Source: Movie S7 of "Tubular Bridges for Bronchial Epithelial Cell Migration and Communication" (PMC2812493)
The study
The authors grow primary human bronchial epithelial cells (EPs) alone or mixed with primary human aortic endothelial cells (ECs) or lung fibroblasts. They examine long, thin structures that connect EPs, which they call EP bridges, and ask how these form, what they do and what regulates them. In the EP/EC co-cultures, multilayered EP masses, called EP islands, are surrounded by a monolayer of ECs.

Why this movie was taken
It is part of the live description of individual EP bridges in EP/EC co-culture. It follows one EP bridge connecting EP islands. No drug treatment is stated. It is time-lapse phase-contrast light microscopy on an inverted microscope (4x phase lens according to the caption), in a single panel. There is no fluorescent marker, so the colours do not report any molecule. The time is printed in the frames, from 0 h to 3 h; the interval between frames is not stated. Scale bar 50 µm.

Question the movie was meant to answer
What happens to an existing EP bridge, and to the cells at its ends, over a few hours?

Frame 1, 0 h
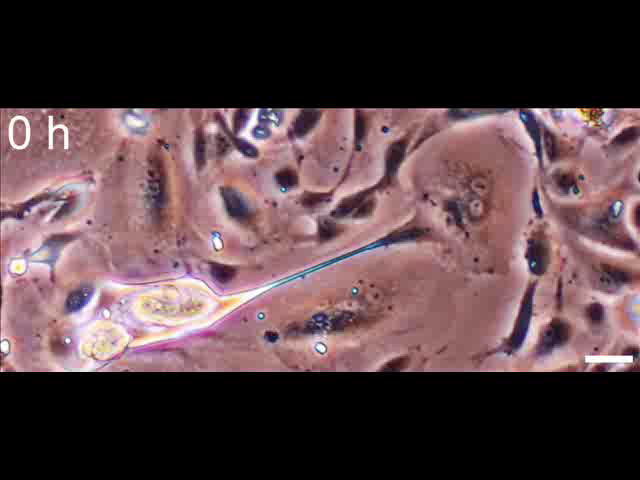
This co-culture combines two cell types with different adhesive habits. Bronchial epithelial cells hold tightly to one another and pile into multilayered islands, while aortic endothelial cells spread as a thin monolayer around them. Here a small epithelial group, two rounded, strongly refractile bodies that must be thick to bend light so much, sits among flat, low-contrast cells that are probably mostly endothelium. The epithelial group tapers into an EP bridge, a strand only a few micrometres wide that spans roughly 200 µm of the monolayer and ends in a flared, phase-dark foot beside a very large, well-spread cell.

The bridge is nearly straight, and its cell-side root is drawn into a cone, which suggests that it is under tension and anchored at both ends. In other cells, long extensions of this kind rely on actin and microtubules for contractility, stiffness and transport, but phase contrast shows neither. It also cannot show whether the strand's interior is continuous with the cell at the far end, or whether that cell is epithelial.

The movie starts with the bridge already made, so it cannot tell us how it formed. It can test whether the bridge is a stable tether, retracts or breaks, or serves as a track that carries material or whole cells between islands.

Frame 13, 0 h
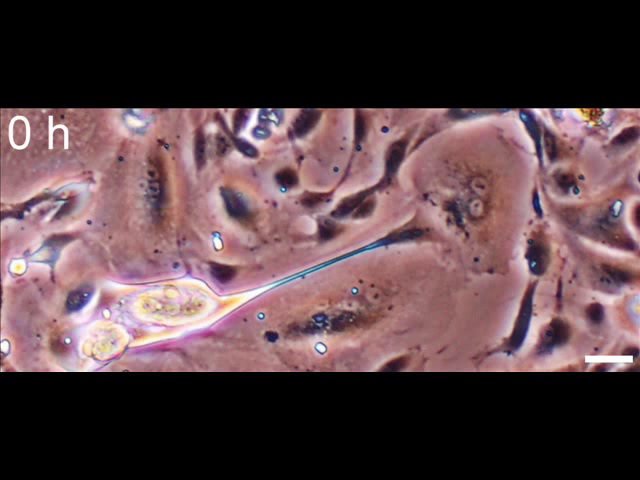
The bridge and its cells do not visibly change here. The strand keeps its straight course and length, the epithelial group keeps its cone-shaped root, and the far foot stays beside the same large, spread cell. The surrounding monolayer cells, presumably endothelial, also hold their outlines and positions, and even the small granules in them stay put, while the slight gain in sharpness comes from the video encoding.

The clock still reads 0 h, and living cells would normally show at least some granule movement between time-lapse exposures, so this is probably the opening image held on screen. The stillness therefore says nothing yet about whether the bridge is a stable tether, and the inference that it is under tension still rests on its shape alone. This remains the baseline for judging later movement of the foot, the strand or the rounded epithelial cells.

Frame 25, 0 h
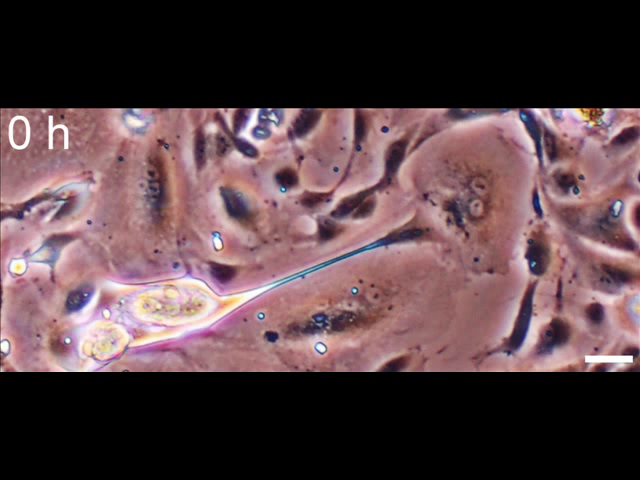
The bridge, the epithelial group and the surrounding monolayer again show no change. The strand, its foot and even the dark granules clustered near the centre of the large spread cell stay exactly in place, and the clock still reads 0 h. This fits the earlier reading that the opening image is being held, so it adds no evidence that the bridge is stable or under tension.

The large cell beside the foot contains two rounded, ring-like bodies, each about 15 µm across with dark material inside. They are probably two nuclei with nucleoli, which would make this a binucleate cell, although vacuoles could look similar in phase contrast. Large multinucleate variants occur among endothelial cells of the adult human aorta (PMC8835708), so this cell may be endothelial, but epithelial cells can be binucleate too. The foot itself flares into a wedge between this cell and its neighbours. If they are endothelial, the bridge would be anchored on or beside the monolayer here rather than joined to a second epithelial island, but shape alone cannot settle that.

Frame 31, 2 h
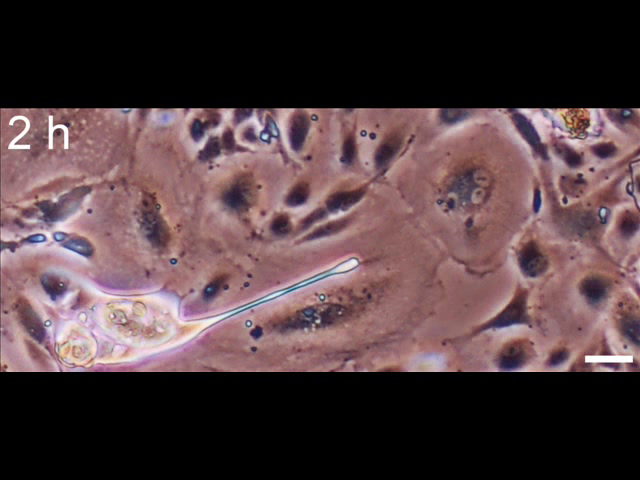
The bridge has let go at its far end and is being drawn back toward the epithelial group. The flared, phase-dark foot beside the binucleate cell is gone, and spread cells now meet where its wedge lay. The strand ends in a bright, rounded knob about 10 µm wide, probably because the tip lost its adhesions and rounded up, gathering cytoplasm and membrane. Measured against the neighbouring monolayer cells, the tip has withdrawn about 70 µm. Roughly 40 µm of this is movement of the bridge's root, with the rounded epithelial bodies following by 20–35 µm, and about 30 µm is shortening of the strand. The thinnest part of the strand has also become thicker, which fits a stretched process shortening while keeping its contents.

This supports earlier tension, probably from actomyosin, but the group may have pulled the foot free or recoiled after release. The gap hides the order and whether release was sudden. A faint dark streak continues some 25 µm from the knob toward the old foot site. It may be a retraction fibre still holding the tip, or a fold in the cell beneath, so the straightness of the strand could reflect remaining contacts as well as internal stiffness. The binucleate cell remains close to the old foot site, so the foot was probably a detachable adhesion rather than a fused connection. Neighbouring monolayer cells have changed shape and position, and their motility could have loosened it.

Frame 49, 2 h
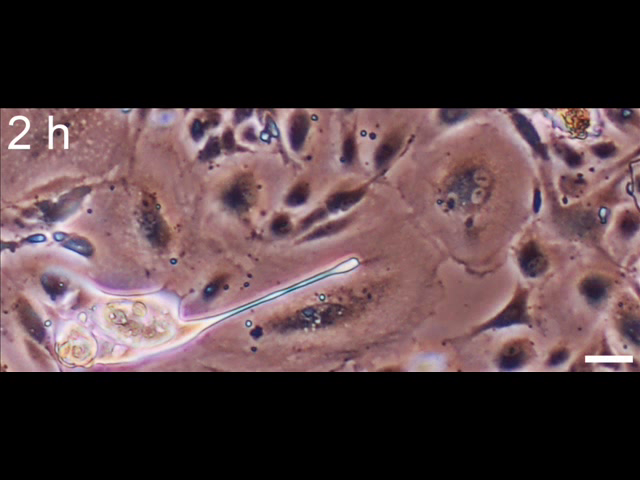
The detached bridge and its cells show no further movement. The knob, the strand, the epithelial group and even the small granules in nearby monolayer cells all hold their places while the clock stays at 2 h. As at 0 h, this is probably one exposure held on screen, so it does not show that retraction has paused or that the free strand is stable.

The held view does show that the strand is uneven in width. It broadens smoothly into the epithelial cone, has a slight swelling partway along, and widens again at the knob. Cytoplasm is probably spread unevenly along it, as in other retracting cell processes, where shortening gathers material into swellings. A single image cannot show whether this material is moving toward the epithelial group. The next time point can test whether the knob keeps withdrawing, re-attaches or extends again.

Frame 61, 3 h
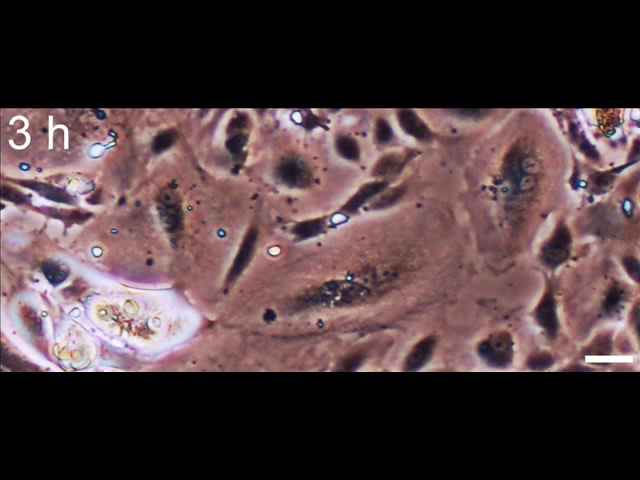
The epithelial group has apparently taken the rest of its bridge back. At 2 h the free strand still ran almost 200 µm from its root; now only a short, dark point remains at a blunt corner of the group. Measured against the neighbouring monolayer cells, the two rounded epithelial bodies have moved about 30 µm farther away, yet the corner sits close to where the bridge was rooted. Shortening of the strand itself, probably by actomyosin contraction and loss of its remaining contacts, would therefore account for nearly all of this withdrawal. If the tip was drawn in, it averaged at least 3 µm per minute.

The group's bright, thick margin has broadened between the retreating bodies and the old root, which fits cytoplasm and membrane returning to it. The one-hour gap cannot exclude that part of the strand broke off and floated away.

Monolayer cells remain spread where the strand lay, while the binucleate cell has narrowed and shifted about 30 µm relative to its neighbours, away from the group. The movie therefore shows that this bridge detached, shortened and then disappeared within 3 h; complete resorption is the likeliest ending, but it was not seen. No whole cell was seen travelling along the bridge.

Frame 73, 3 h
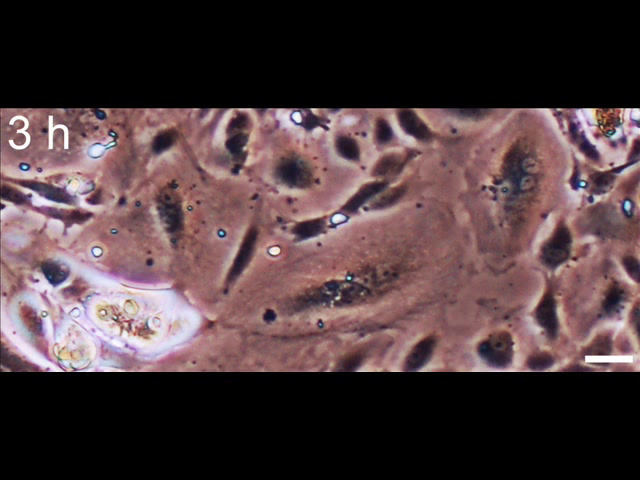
The epithelial group and the neighbouring monolayer show no further change. The blunt corner where the bridge was rooted, the vacuoles inside the rounded epithelial body and the granules of the flat cells all keep their places at 3 h. This is probably again one exposure held on screen, so it cannot show whether withdrawal has finished or whether the group will extend a new bridge.

The still view helps to show what the bridge left behind. From near the dark point at the group's corner, a faint line runs along one side of the large spread cell next to it. It is probably that cell's border or a fold in its thin cytoplasm rather than a remnant of the bridge: a similar band lay on the same side of this cell's dark centre at 2 h, while the bridge itself passed along the opposite side. Along the bridge's former course the monolayer now shows no distinct line, and the streak ahead of the knob at 2 h cannot be picked out. Fine retraction fibres, which migrating cells leave in their wake (PMC9786993), could still be too thin or too low in contrast to see without a membrane or actin label.

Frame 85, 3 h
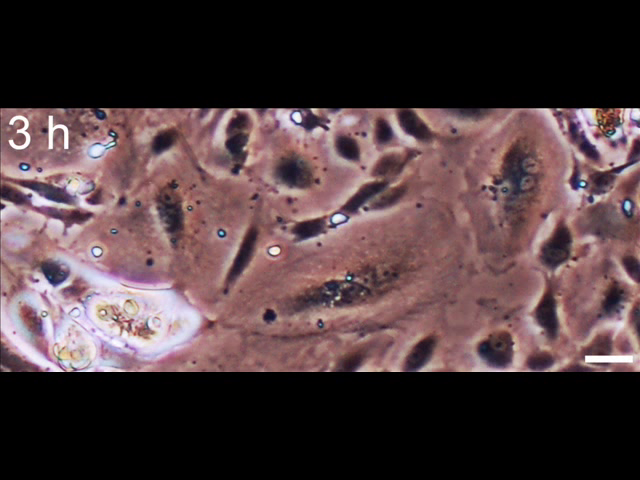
The epithelial group and the monolayer show no change while the clock stays at 3 h. The blunt corner, the vacuoles and the small granules all keep their places, so this is probably the same exposure still held, and it does not show that the system has reached a resting state.

Close to the epithelial group, on the side away from the old bridge, a dark, spindle-shaped cell has a scalloped edge facing the group, with concave arcs between short, pointed projections. In other cells such arcs form where a contractile margin pulls inward between remaining adhesions (PMC8391736), so this cell is probably under tension too, although rounded lobes of a neighbouring cell could give a similar outline. Pulling against adhesions may therefore not be special to the bridge, but one cell's outline in a still image is weak evidence, and phase contrast reports neither force nor adhesion.

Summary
A small, thick group of epithelial cells holds together among flat, probably endothelial monolayer cells, and its long bridge can lose its anchorage and be withdrawn. At 0 h the bridge was already made: straight, rooted in a cone, over 200 µm long, with its foot in a wedge beside a large, probably binucleate spread cell. By 2 h the foot had detached. Relative to neighbouring cells, the tip had withdrawn about 70 µm as a bright, rounded knob: the root had moved about 40 µm and the strand had shortened by about 30 µm and thickened. A faint streak ahead of the knob may mark a lingering contact. By 3 h the strand was gone, leaving a pointed corner on a broader epithelial margin, and the rounded epithelial bodies lay another 30 µm or so from their neighbours. The likeliest mechanism is lost adhesion followed by actomyosin contraction, with cytoplasm and membrane returning to the group. The monolayer cells stayed spread but changed shape and position. Only three distinct times are seen, so the course of release and withdrawal between them is unknown.

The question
Partly answered. An existing bridge can detach at one end and disappear into, or at least toward, its epithelial group within three hours. The 0 h frame shows it attached, the 2 h frame shows the free knob and shifted group, and the 3 h frame shows the strand gone and the group's margin broadened. The cells at its root stayed together and moved away from the neighbouring monolayer cells in both intervals. The large cell at the far end remained, later narrowing and shifting the other way. No second epithelial island is evident at the foot, and no cell is seen travelling along the bridge. Complete resorption is inferred, and the cause of detachment is not shown.

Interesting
The detached strand stayed straight with a swollen tip at 2 h, and a faint dark streak some 25 µm long led from the knob toward the old foot site. This could mean internal microtubule or keratin support, or lingering contacts with the monolayer. In laryngeal carcinoma cells, comparably long tubes contain both F-actin and microtubules (PMC4063716). The shape is clear, the cause uncertain. Live actin and microtubule labels, with laser cutting and blebbistatin or nocodazole, would separate these.

A dark, oval cell touching the group kept close to it as the group moved between 0 and 2 h, and was still beside it at 3 h. It could be an epithelial member or an adherent endothelial neighbour. I am moderately sure that it is the same cell. E-cadherin and VE-cadherin staining, with frequent imaging, would identify and track it.

By 3 h, a bright epithelial margin appears to surround a dark cell that lay outside the group at 2 h and kept its place beside the rounded bodies. The group may have spread over or under it, perhaps using material returned from the bridge, but a similar cell could have moved in. I have low confidence in this. Differently labelled cell types and confocal sections would test it.

